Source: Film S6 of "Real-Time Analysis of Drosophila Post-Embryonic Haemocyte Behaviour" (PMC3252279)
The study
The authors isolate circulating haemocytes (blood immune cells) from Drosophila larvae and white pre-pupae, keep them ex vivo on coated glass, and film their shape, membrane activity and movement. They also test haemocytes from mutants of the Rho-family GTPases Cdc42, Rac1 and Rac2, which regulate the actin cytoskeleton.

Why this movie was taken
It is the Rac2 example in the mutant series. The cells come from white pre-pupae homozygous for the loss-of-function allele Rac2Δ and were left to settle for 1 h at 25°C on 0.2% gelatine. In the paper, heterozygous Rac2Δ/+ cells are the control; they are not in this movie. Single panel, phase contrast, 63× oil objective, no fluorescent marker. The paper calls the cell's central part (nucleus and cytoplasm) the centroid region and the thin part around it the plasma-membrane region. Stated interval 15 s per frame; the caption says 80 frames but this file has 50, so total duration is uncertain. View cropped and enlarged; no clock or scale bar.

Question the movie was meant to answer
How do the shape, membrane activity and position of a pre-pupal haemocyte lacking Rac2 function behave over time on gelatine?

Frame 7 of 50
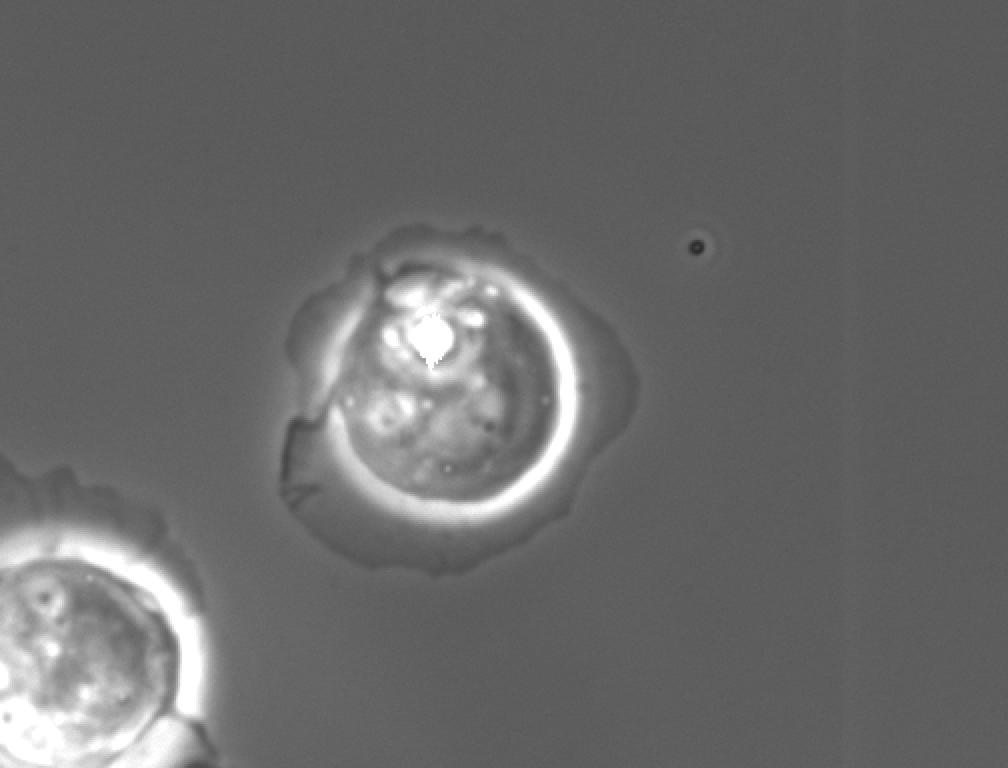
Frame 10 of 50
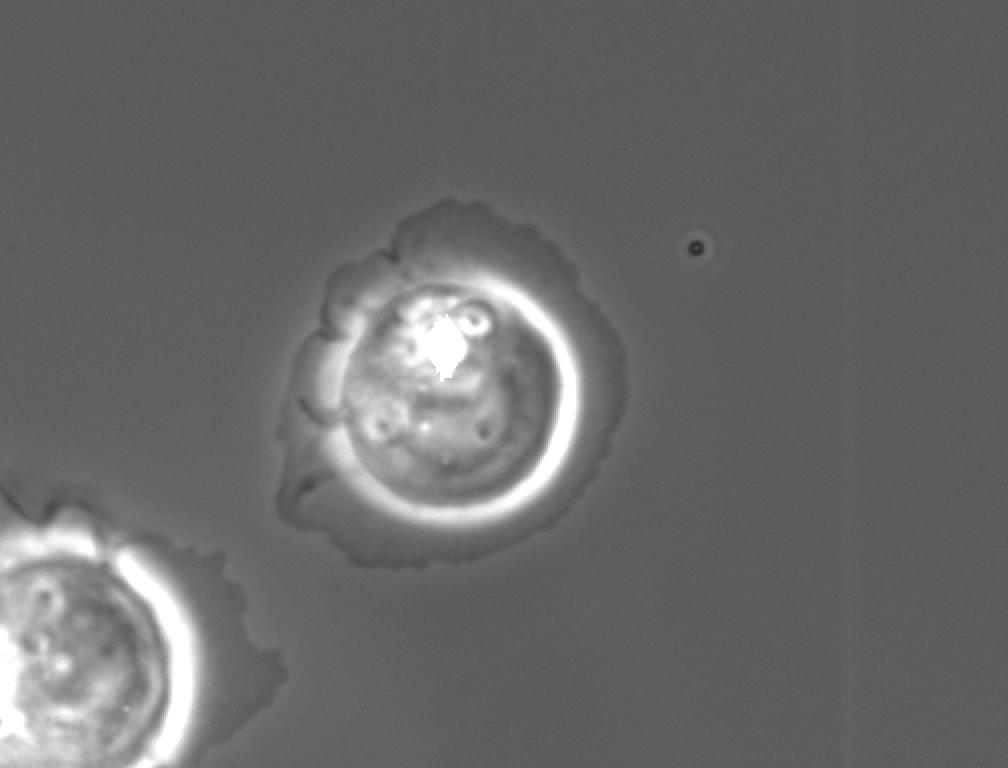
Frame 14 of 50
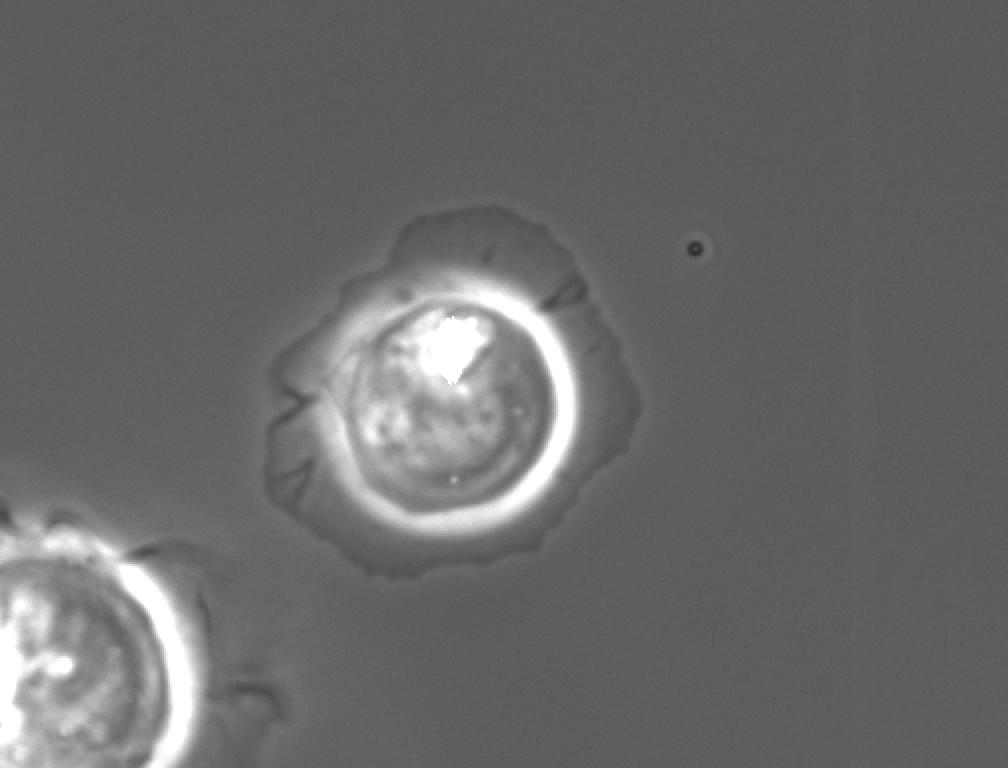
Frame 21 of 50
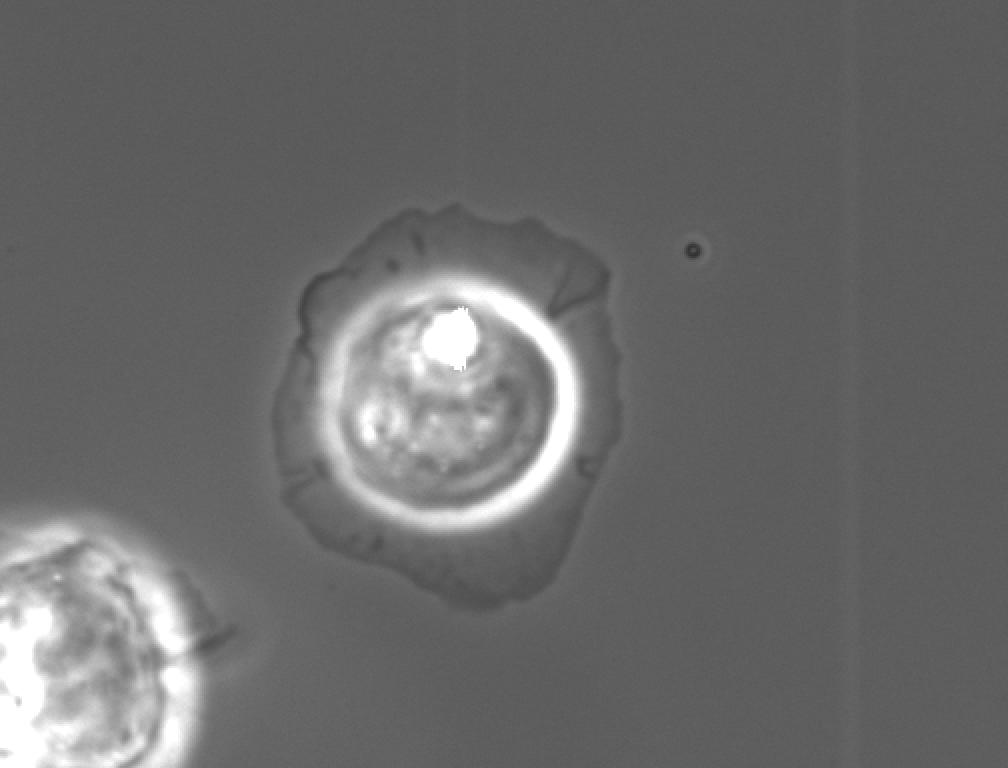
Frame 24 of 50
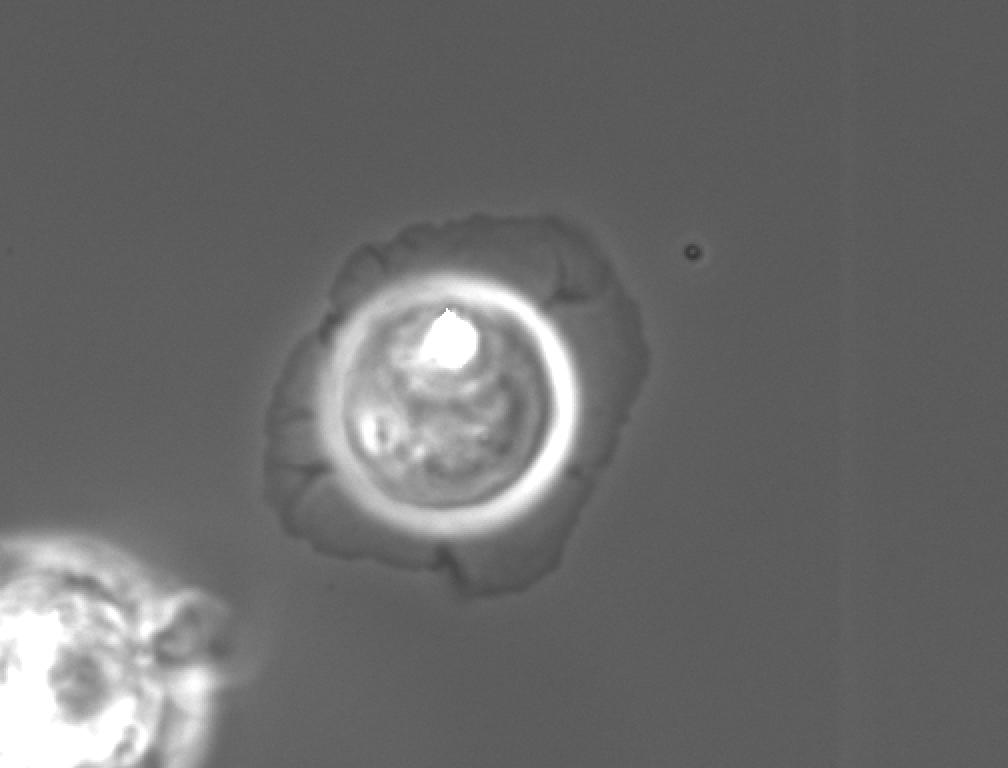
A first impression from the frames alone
The skirt keeps splitting at two nearly fixed positions. The frames show pleats, clefts or folds returning near two angular positions. On the neighbour-facing flank they appear in 7-17, 29-39, 44-48 and finally as the bite in 49-50. On the upper far flank they appear in 13-27, 29-31 and 38-50. New lamella erases the margin defect several times, yet it reappears close by. The notes treat pleats as short-lived warnings of a split and not as recurring sites. Inference: the cell may keep a positional memory, such as a cortical or microtubule structure or an adhesion-poor sector. A flaw in the gelatine could also do this. Exact angles were not measured.

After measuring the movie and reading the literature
Long-lived skirt folds, not proven fixed splitting sites
In one fly blood cell, dark folds in the thin skirt cluster near two places, but one site is mostly a single long-lasting fold, the other returned clearly only once, and the evidence for true return beyond chance is fragile.

What cannot be tested comes first. There is one Rac2-mutant cell, no heterozygous control, and no label for actin, microtubules or adhesions. The cell barely moves relative to the resting speck, so a mark in the cell and a mark on the gelatine look alike. Positional memory can be neither shown nor excluded.

The first reader saw the skirt splitting repeatedly at two nearly fixed positions. The folds are real. After unwrapping the skirt, a dark radial ridge lies near 185° in 84% of frames and near 40° in 68%. But 204°, 105-120°, 265° and 334° also hold pleats, and the dominant two are only marginally more occupied than chance (p = 0.055).

The two sites differ. On the neighbour-facing flank, the pleat fades and sharpens but forms one bridged track in frames 12-50: persistence, with no long absence. On the upper far flank the sheet collapses, leaves a cleft in frame 34, regrows nearly clean, and pleats again by frame 37, about 11° away. That is one convincing return.

Long life is not general: 9 of 42 pleat tracks reach eight detections, though they carry 48% of all detections. Is return more than persistence? At lower thresholds, yes (46 pairs v 32.3, p = 0.0025; 31 v 22.2, p = 0.02). At the strict threshold, no (9 v 7.9), and the excess weakens when pleats born amid passing debris are dropped (p = 0.09). New pleats land on old sites no more often than chance (21 v 21.2). The evidence is suggestive and fragile.

The wild-type (S1) and Rac1 (S5) cells also have long pleats (13 of 38 and 13 of 47 tracks) and strong angular crowding, but no significant excess of returns at the matched threshold. So long pleats are not peculiar to this cell; whether returns are cannot be judged from one cell each.

Margin notches are preceded by a ridge three frames earlier in 59 of 147 cases (22% expected, p = 0.017); ridges after notches are not in excess. Pleats therefore tend to precede splits, while refolding of a split is seen as an event, not a rule.

I favour folding at boundaries between lamella lobes of a stationary cell (inferred, 0.6). The source paper pictures pleats and describes ruffling and cells fixed in place, without mapping recurrence. Radial structures outlasting edge cycles and mechanical bundle buckling are known in fibroblasts. What remains new is a small angular description.

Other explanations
1. Cell-intrinsic positional memory (cortex, microtubules, adhesions), about 0.15. For: the excess of returns at lower thresholds and the one return at 40°. Against: excess lost at threshold 4 and weakened without debris-born tracks. Organelles and sites do not clearly move together: centroid texture turned about -17° by f40 and was near -4° by f50, while the 185° ridge went from 186° to about 190° in f31-39 and the 40° site shifted to 33° and stayed. The bright granule moved about 40-50° relative to other organelles, so the centroid is a poor reference.
2. Substrate feature (gelatine flaw, adhesion-poor spot), about 0.15. For: cell and speck stay together, so sites are also fixed on the substrate within error. Against: bare strip at 30-50° in f33-35 shows no distinctive texture (SD 0.6-0.7 v 2.1-2.4 elsewhere, a weak test because bright neighbours raise the comparison); the site shifts about 11°. A chemical flaw would be invisible.
3. Neighbour sets the left site, about 0.05: its protrusions reach this way in f9-17; but the far-flank site is also strong. Untested.
4. Chance crowding plus tracking choices, about 0.05 as the whole story: top-two occupancy does not reject it (p = 0.055), the lower-threshold pair test does.
5. Optical artefact: unlikely; folds are resolved over successive frames and drift was corrected.

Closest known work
Nearest opened: PMC3252279 (source): same cells, pleats pictured and ruffling described; left over is only the angular map of where pleats stay and return.
PMC3863427 (opened passages): ex vivo pre-pupal haemocytes protrude and retract at varied angles with multiple ruffles; no recurring sites in passages read.
PMC4167701 (opened passages): fibroblast filopodial shaft adhesions mature while the lamellipodium cycles beside them and locally suppress ruffling. Same: a radial structure outlasting edge cycles. Different: labelled adhesions, another cell type, stabilising rather than splitting.
PMC7296148 (opened passages): fibroblast actin bundles drift, collide, fuse and buckle for mechanical reasons. Same: radial structures explained mechanically. Different: no recurrent splitting.
PMC11507850 (ruffle review) and PMC9201722 (haemocyte Arp2/3): search results only, not opened.

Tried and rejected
Background-threshold margin map failed because the ring halo brightens the inner skirt; replaced with an approximate edge-gradient margin. First speck window missed the speck; fixed. Centroid rotation as a cell-frame clock was inconclusive. My earlier pair test (57 v 34) was inflated by broken tracks and was replaced by the bridged version (46 v 32.3). Births-on-old-sites is near saturation and has low power. Thresholds and tolerances were varied without multiple-test correction. S1 and S5 used a different radial band and patch-tracked centres, so between-movie numbers are not strictly comparable. Nine literature searches gave no title or abstract on recurrent pleat sites; open-access only.

